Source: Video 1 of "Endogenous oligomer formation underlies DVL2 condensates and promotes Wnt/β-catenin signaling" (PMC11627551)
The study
The authors use human cell lines to ask how DVL2 molecules associate with each other, which parts of the protein are involved, and what this means for Wnt/β-catenin signalling. Overexpressed DVL2 was already known to form microscopically visible, membrane-free assemblies called condensates.

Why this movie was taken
It is part of the tests of the physical nature of these assemblies. Living U2OS cells transiently expressing GFP-tagged full-length DVL2 are filmed during osmotic shock: the culture medium was replaced with 50% hypoosmolar phosphate-buffered saline, a treatment used to challenge phase separation. Green is GFP-DVL2 fluorescence; there is no other marker. Single panel, widefield microscope, 40x/0.50 objective, constant exposure. Images were taken every 15 s over 3 min; the file has more frames than time points, so some frames may be repeated or blended. No clock or scale bar is visible in the frames supplied.

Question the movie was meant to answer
Does the distribution of GFP-DVL2 in the cells change during osmotic shock, and if so how, when and where?

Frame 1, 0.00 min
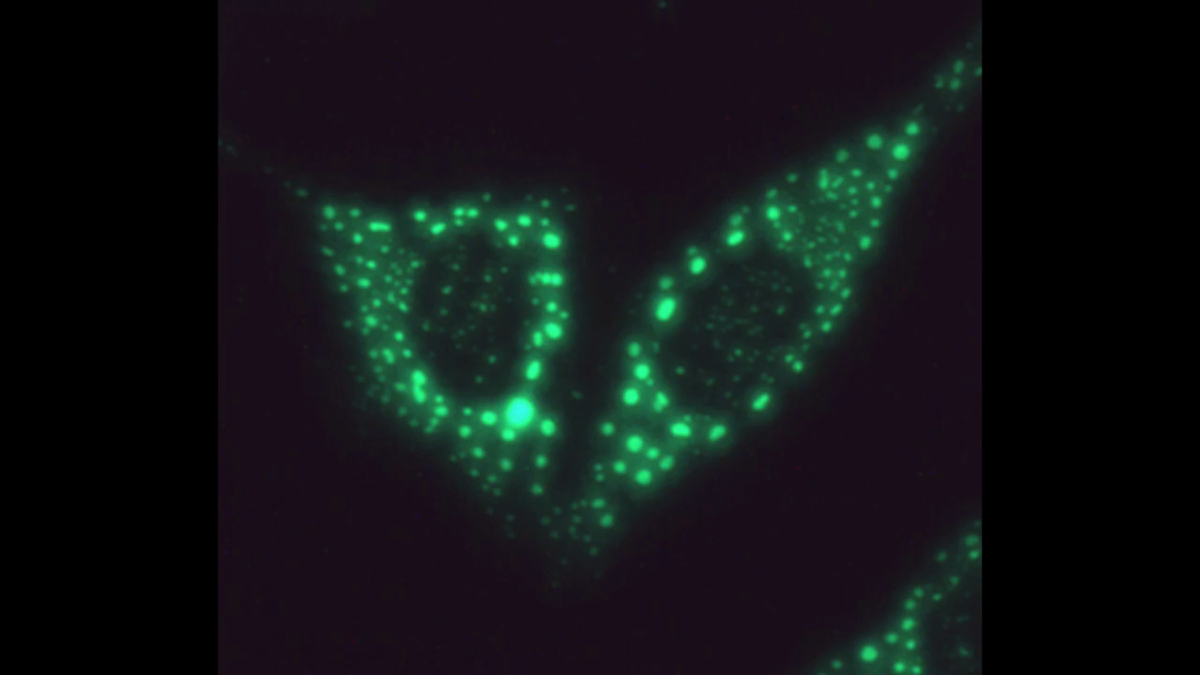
DVL2 is a cytoplasmic scaffold of the Wnt pathway: in other work, its DIX domain and further contacts let molecules polymerise, giving the many weak bonds needed to gather Axin and other partners at activated receptors and so stabilise β-catenin [PMC5065529]. When overexpressed, as here, DVL2 collects into membrane-free assemblies that should exchange molecules with a dissolved pool.

At this first time point GFP-DVL2 is strongly assembled in two whole U2OS cells and part of a third. Close to two hundred puncta of very different sizes crowd the cytoplasm around the nuclei and thin out into the cell processes. One especially large, bright body sits beside the nucleus of one cell, and a few elongated or touching puncta could be fusing or merely neighbours. Diffuse signal between puncta suggests a dissolved pool, though widefield blur contributes. The nuclei are largely dark; the many small, sharp specks over them probably lie in cytoplasm above or below.

Hypoosmotic medium should draw water in, swelling the cells and diluting protein, salts and crowders. If the puncta depend on concentration and weak, reversible contacts, DVL2 should leave them for the cytosol; stable aggregates or vesicle-bound protein should resist. No dissolution is evident yet, but one frame cannot exclude an early response.

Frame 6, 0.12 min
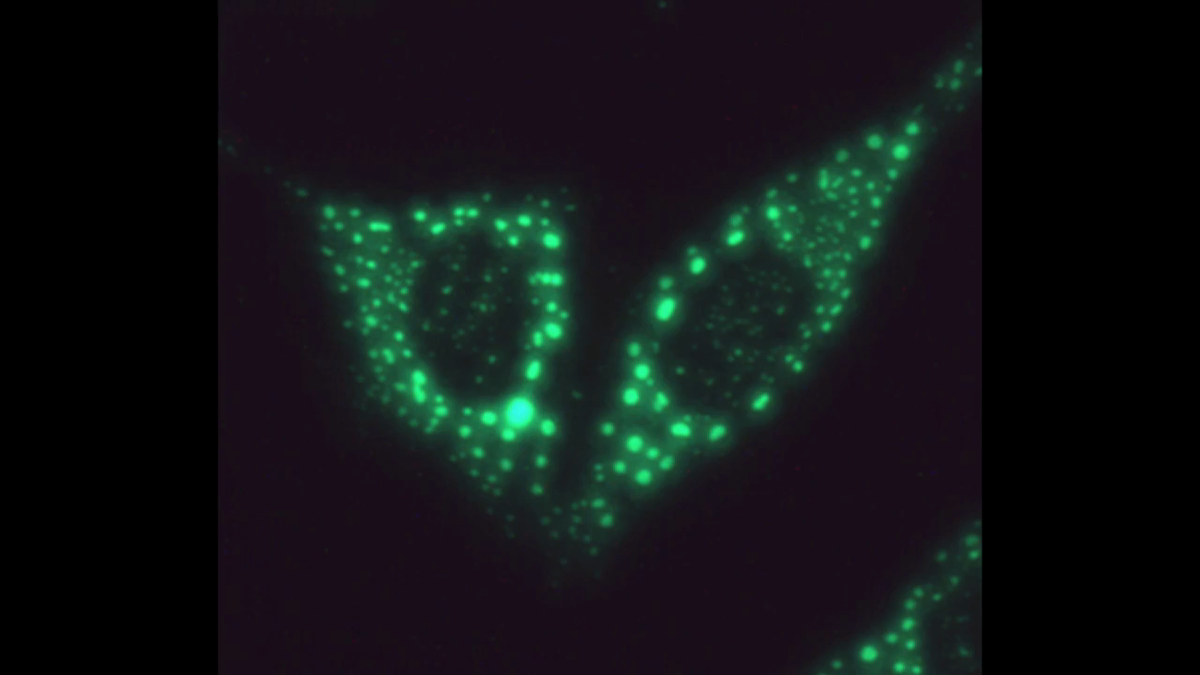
GFP-DVL2 stays assembled over these 7 s: the same puncta sit in the same places around both nuclei, the large body beside one nucleus is undiminished, and the signal between puncta has not visibly risen. The touching and elongated puncta neither merge nor separate, and the cell outlines do not widen, so neither loss of DVL2 to the cytosol nor swelling can be seen.

This says little about how firmly DVL2 is held. Images were taken only every 15 s, so this is probably the same exposure repeated; even small puncta, which would be expected to jiggle in living cytoplasm, are unmoved. It is therefore not evidence that the assemblies resist dilution, and the choice between reversible condensates and stable aggregates remains open until the next real time point.

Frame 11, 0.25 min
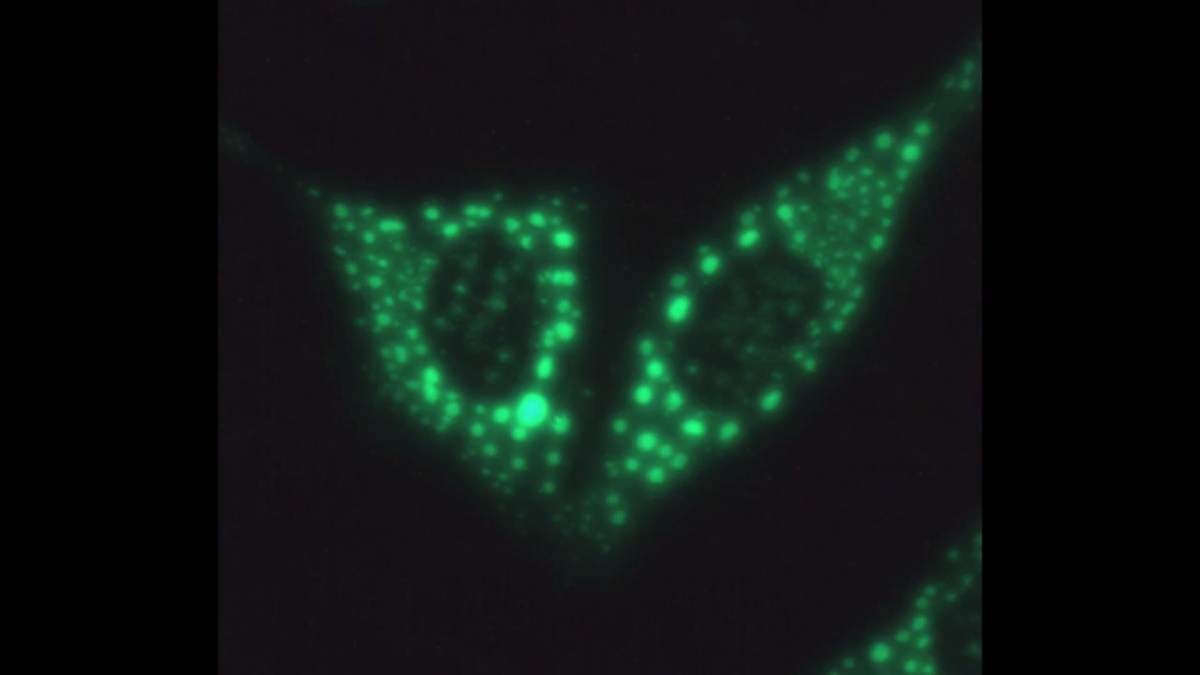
GFP-DVL2 remains assembled in this first new exposure, so up to now the shock has not visibly emptied the larger puncta. Nearly all of them, including the large body beside one nucleus, can be matched one to one. The small puncta in the thin processes and over the nuclei look fainter and broader, and the signal between puncta is slightly higher.

That is the pattern expected if DVL2 were starting to leave for the cytosol, with small assemblies affected first because they hold less protein and have more surface for their volume. Loss of focus would look the same, since all puncta edges soften together and a faint row beside one nucleus blurs into a bar without clear fusion. The cells also shift together, more like a disturbance from medium exchange than migration. Swelling could itself lift puncta out of focus, but the cell outlines have not clearly widened. Early release is therefore possible, not shown.

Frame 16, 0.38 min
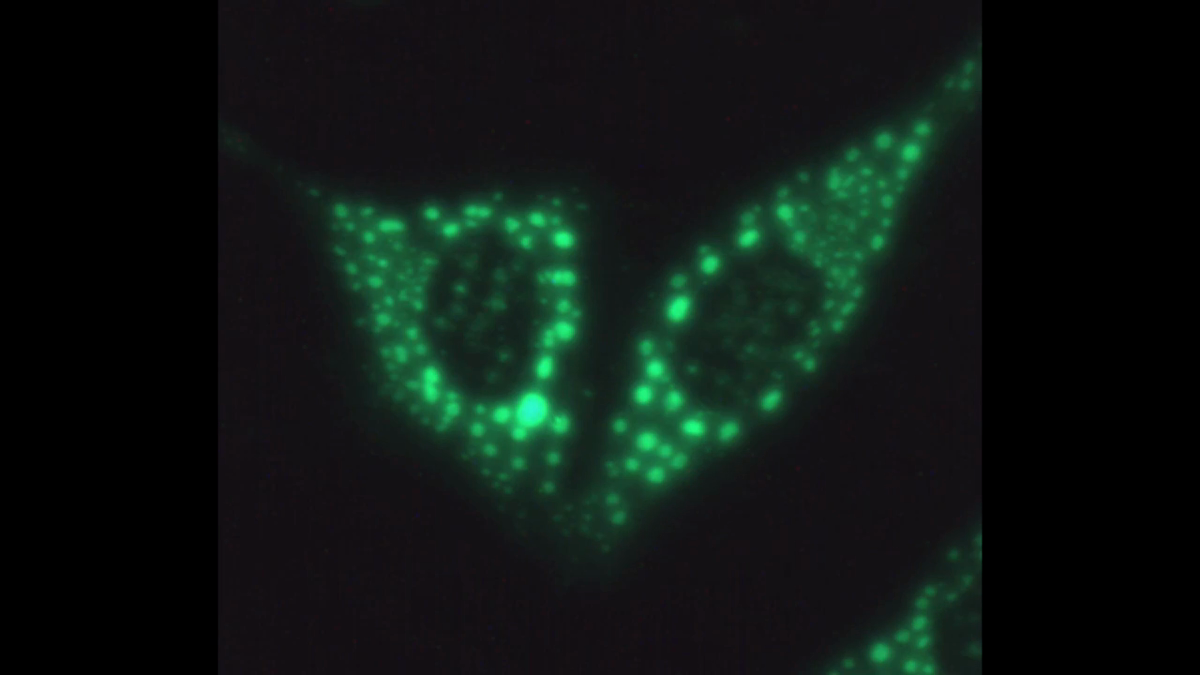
GFP-DVL2 shows no visible change over these 7 s. The large body beside the nucleus, the puncta ringing both nuclei and the small puncta in the processes keep the same positions, sizes and brightness. The diffuse signal between them has not risen further, and neither cell has widened.

With a real interval of 15 s, this is most likely the 0.25 min exposure shown again, since even the smallest puncta, and the faint row beside one nucleus, do not move at all. The stillness therefore cannot be read as DVL2 assemblies resisting dilution, nor as a pause in release. It also cannot tell whether the softer small puncta and slightly raised cytosolic signal noted before were early loss of DVL2 or a focus shift. If DVL2 is leaving, the next new exposure should show small puncta fading further while the cytosol brightens; a focus shift alone would not be expected to progress that way.

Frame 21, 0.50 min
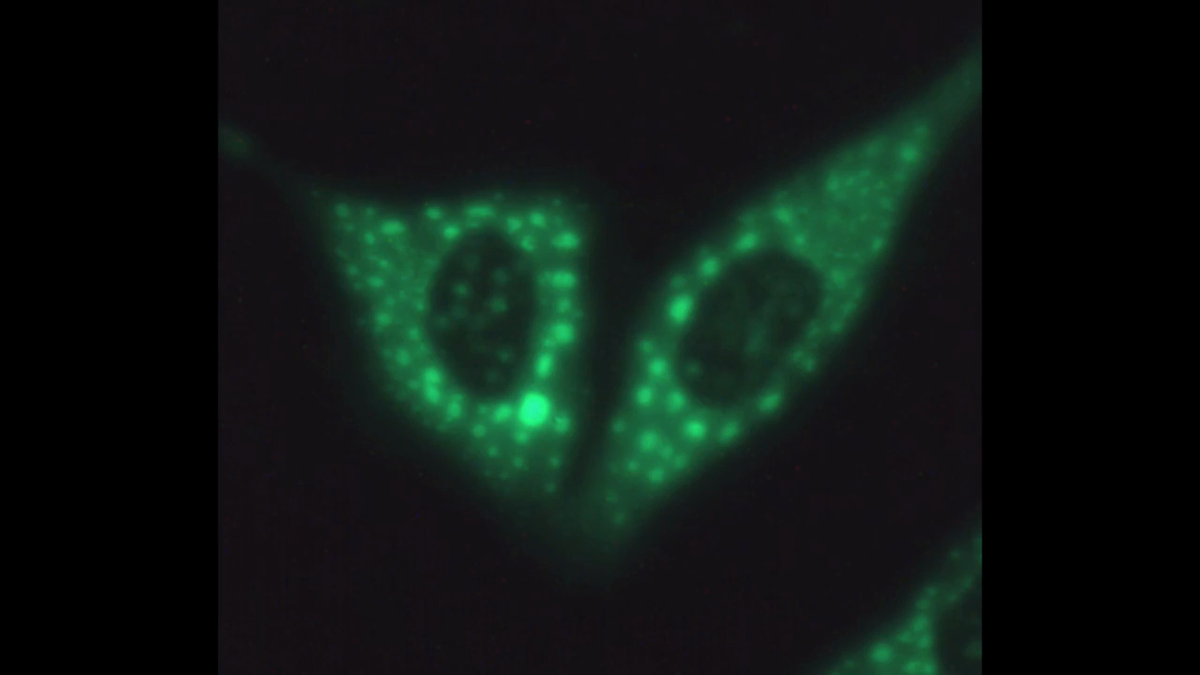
GFP-DVL2 is now leaving its assemblies for the cytosol. Puncta dim where they stand while much of the cytoplasm between them brightens, in both whole cells and the partial third. The total signal hardly changes, so protein is being redistributed rather than lost. Small, medium and most large puncta fade nearly in step, each keeping about half of its starting contrast. Small puncta in the thin processes and the crowded taper of the elongated cell go furthest, to about a third, and have largely merged into diffuse signal. The largest perinuclear body stays bright, as expected if the biggest assembly takes longer to empty, although its centre is near the display limit and could hide an early loss.

Defocus alone is unlikely to explain this, because the nuclear borders now stand out sharply against filled cytosol. The softening at 0.25 min remains ambiguous, since blur could account for much of it. The nuclei stay dark, so the released DVL2 remains mainly cytoplasmic.

Water entry has probably diluted DVL2, salts and crowders enough for weak contacts to break faster than they reform. Vesicle-bound protein or stable aggregates should not disperse this readily. Swelling itself is unproven: brighter cytosol makes the cell edges easier to see.

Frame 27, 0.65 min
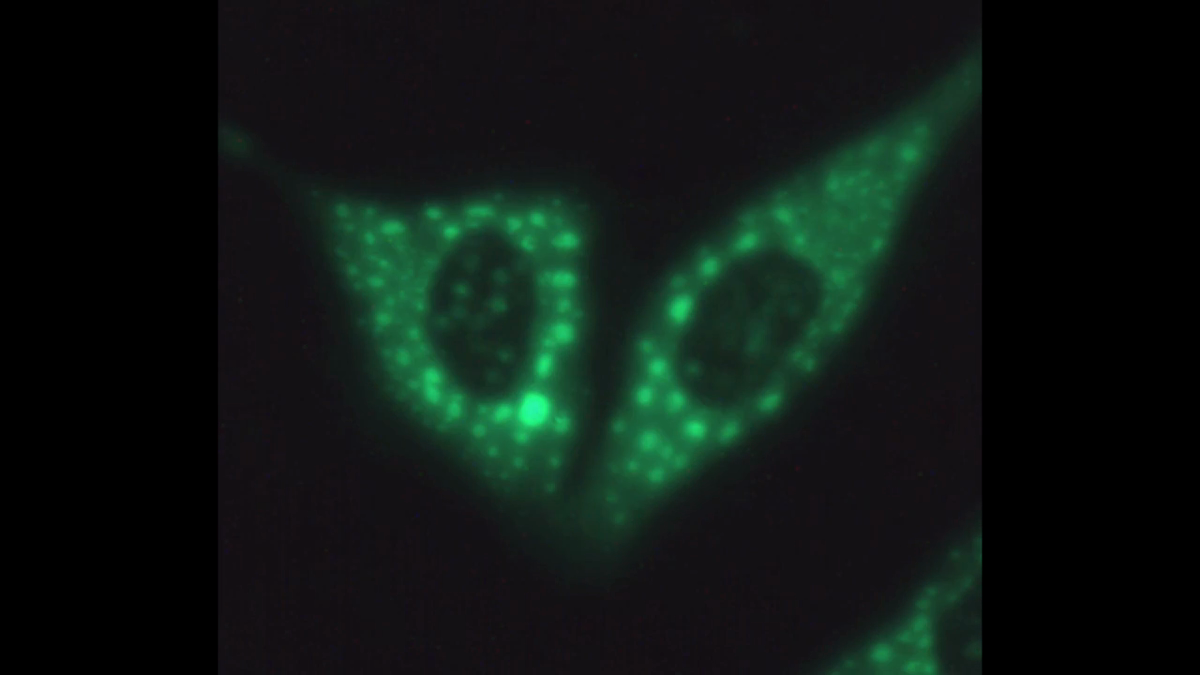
GFP-DVL2 shows no further redistribution over these 9 s. The partly dissolved state reached at 0.50 min is simply held: the surviving puncta around both nuclei, the bright perinuclear body and the raised cytosolic signal keep the same brightness and positions, and neither cell widens.

This is most likely the 0.50 min exposure repeated, because even the faint small puncta in the taper of the elongated cell and over the other cell's nucleus do not move. The stillness therefore does not show that release has paused, or that DVL2 has settled into a new balance between assemblies and cytosol.

The next new exposure should separate these possibilities. If dilution is still breaking contacts faster than they reform, mid-sized puncta should fade next; if a new balance has been reached, they should persist against a steady cytosolic signal.

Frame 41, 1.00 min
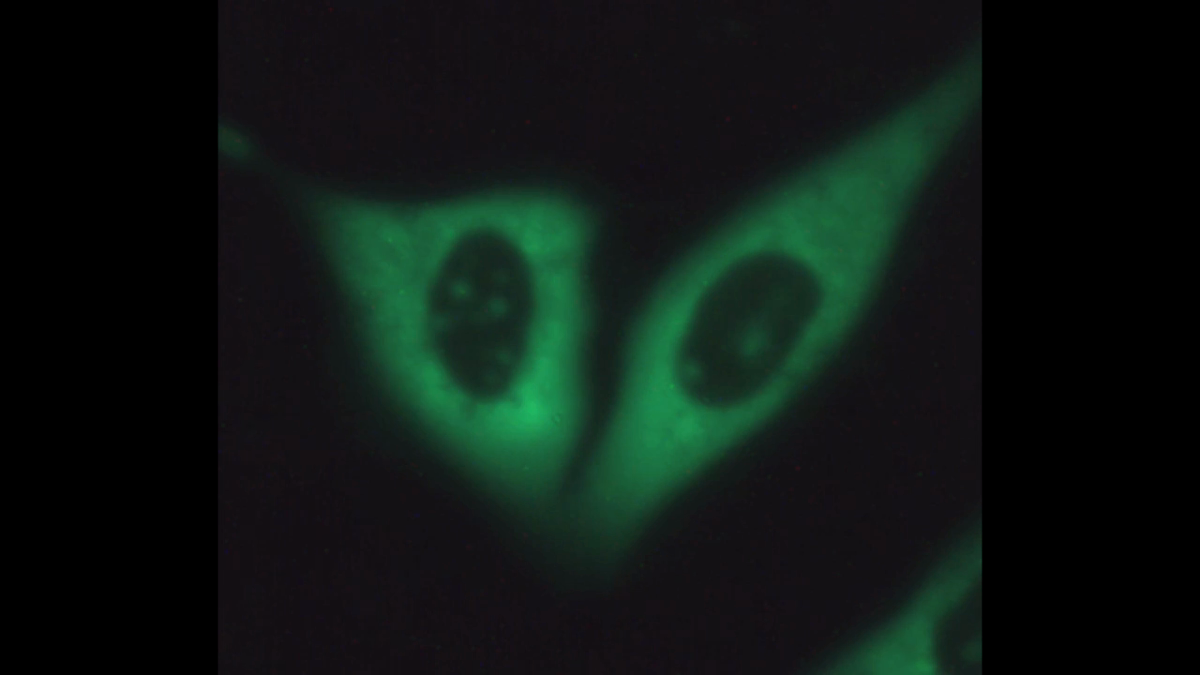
GFP-DVL2 has now almost completely left its assemblies: within about half a minute of the first clear release, both whole cells and the partial third hold it mainly as diffuse cytoplasmic protein. The half-dissolved state was therefore not a new balance. The elongated cell empties first, while the other keeps faint mid-sized puncta and its large body a little longer. That body then fades in place, leaving only a haze beside the nucleus, where release may be finishing or the cytoplasm is thicker.

The cytosol brightens as the puncta vanish, so DVL2 is redistributed. Such loss from all size classes supports weak, reversible contacts that dilution can break, and argues against solid aggregates or intact vesicles. Short oligomers could remain unseen.

The nuclei stay dark with sharp borders, so released DVL2 does not visibly enter them. Faint specks over them outlast the cytoplasmic puncta, which weakens my view that they are ordinary puncta above or below; cytoplasm-filled nuclear folds or intranuclear assemblies are possible. Clear swelling remains unproven.

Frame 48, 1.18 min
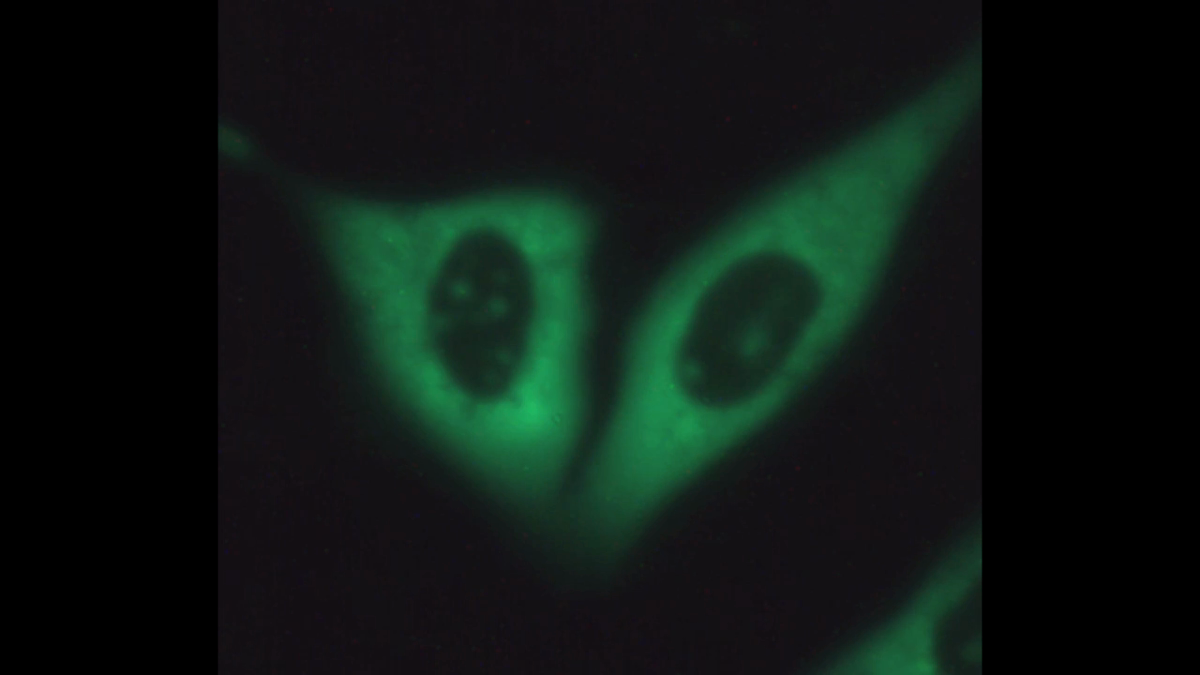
GFP-DVL2 stays dispersed through the cytoplasm, with no visible change over these 11 s. No puncta re-form, the haze where the large body dissolved is neither weaker nor wider, the nuclei stay dark, and the cell edges do not move. Even the faint specks over both nuclei hold their exact places, so this is most likely the 1.00 min exposure repeated and does not yet show that the dissolved state is stable.

The next new exposure should help explain the haze. Freely dissolved protein of this size would probably spread across several micrometres within seconds, so a haze that evens out would be the last release from the large body. One that persists would point to thicker cytoplasm there, or to DVL2 still held in slow, small oligomers. Puncta returning later would suggest that the cells are recovering volume and concentration, which in other cells usually takes minutes.

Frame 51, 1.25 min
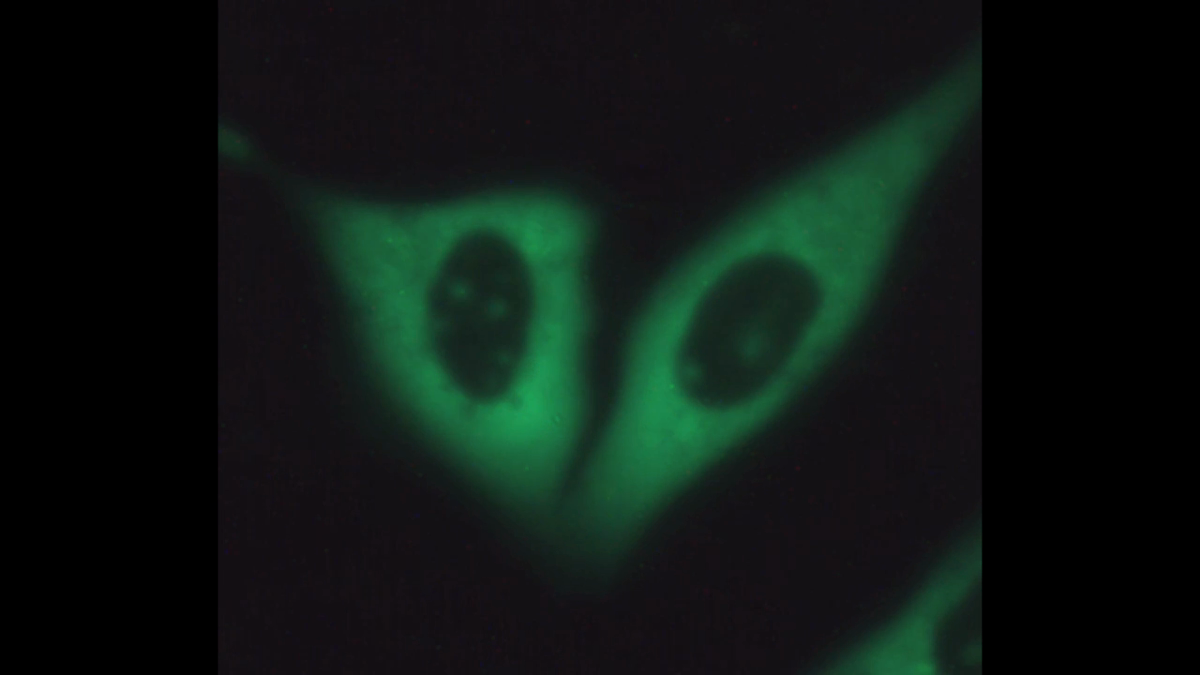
The last large DVL2 store has now emptied into the cytosol. In this new exposure the compact haze beside the nucleus, where the large body stood, has flattened into a broad, weak gradient that blends with the surrounding cytoplasm. This supports reading most of the haze as final release from the body; the slight brightness that remains probably reflects thicker cytoplasm, although slow oligomers are not excluded.

The specks over both nuclei also dim and soften while the nuclear borders stay sharp, so they probably contain DVL2 that disperses late rather than being fixed cytoplasm-filled folds, though a small focus change could contribute. Nuclear signal does not visibly rise.

No cytoplasmic puncta re-form across a real sampling interval, so the dispersed state persists beyond one exposure and shows no sign yet of recovery. Small dark spots by one nucleus are probably organelles excluding DVL2, now easier to see against a uniform cytosol. The cell outlines do not clearly widen.

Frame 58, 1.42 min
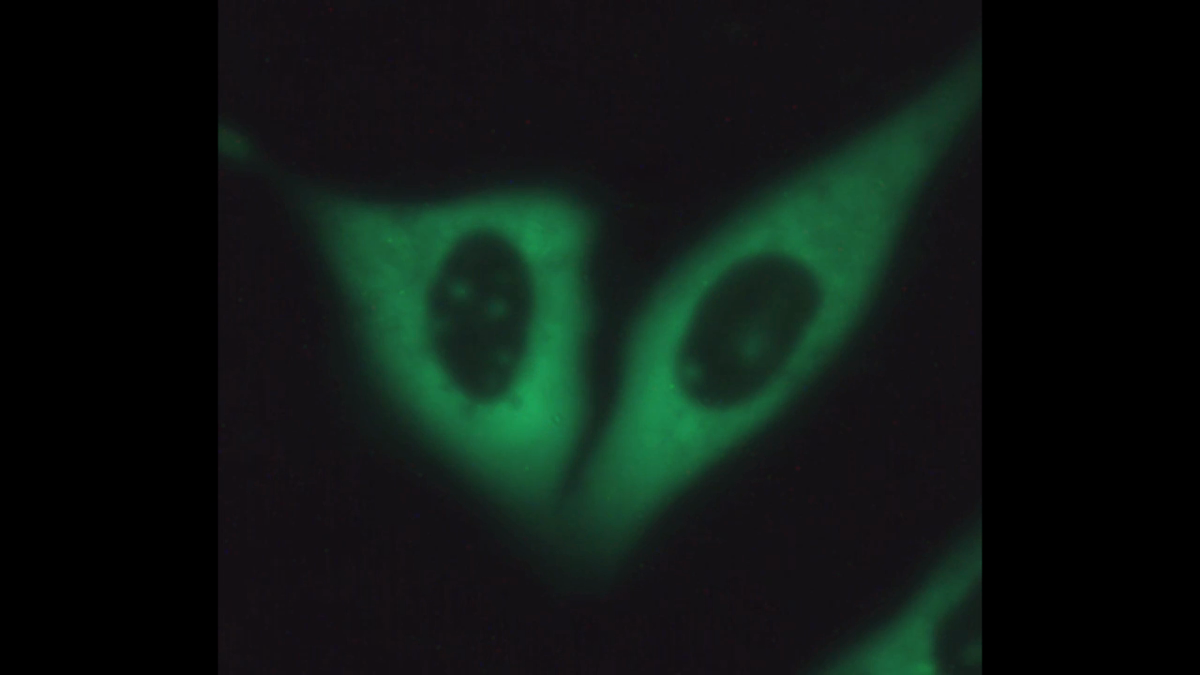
GFP-DVL2 remains spread through the cytoplasm of all three cells, with no visible change over these 10 s. No puncta re-form, the weak gradient where the large body stood neither flattens nor sharpens, and the nuclei stay dark. Because the faint nuclear specks and the small dark gaps beside one nucleus also keep their exact places, this is most likely the 1.25 min exposure repeated, so it adds no evidence that dispersal is stable.

The remaining uncertainty is mostly in the nuclear specks. If they hold DVL2 in the same weak, reversible assemblies, they should go on fading in the next new exposure while the nuclear borders stay sharp. If they persist, they could be cytoplasm-filled folds or DVL2 held by tighter contacts, and the dimming at 1.25 min may have been partly focus.

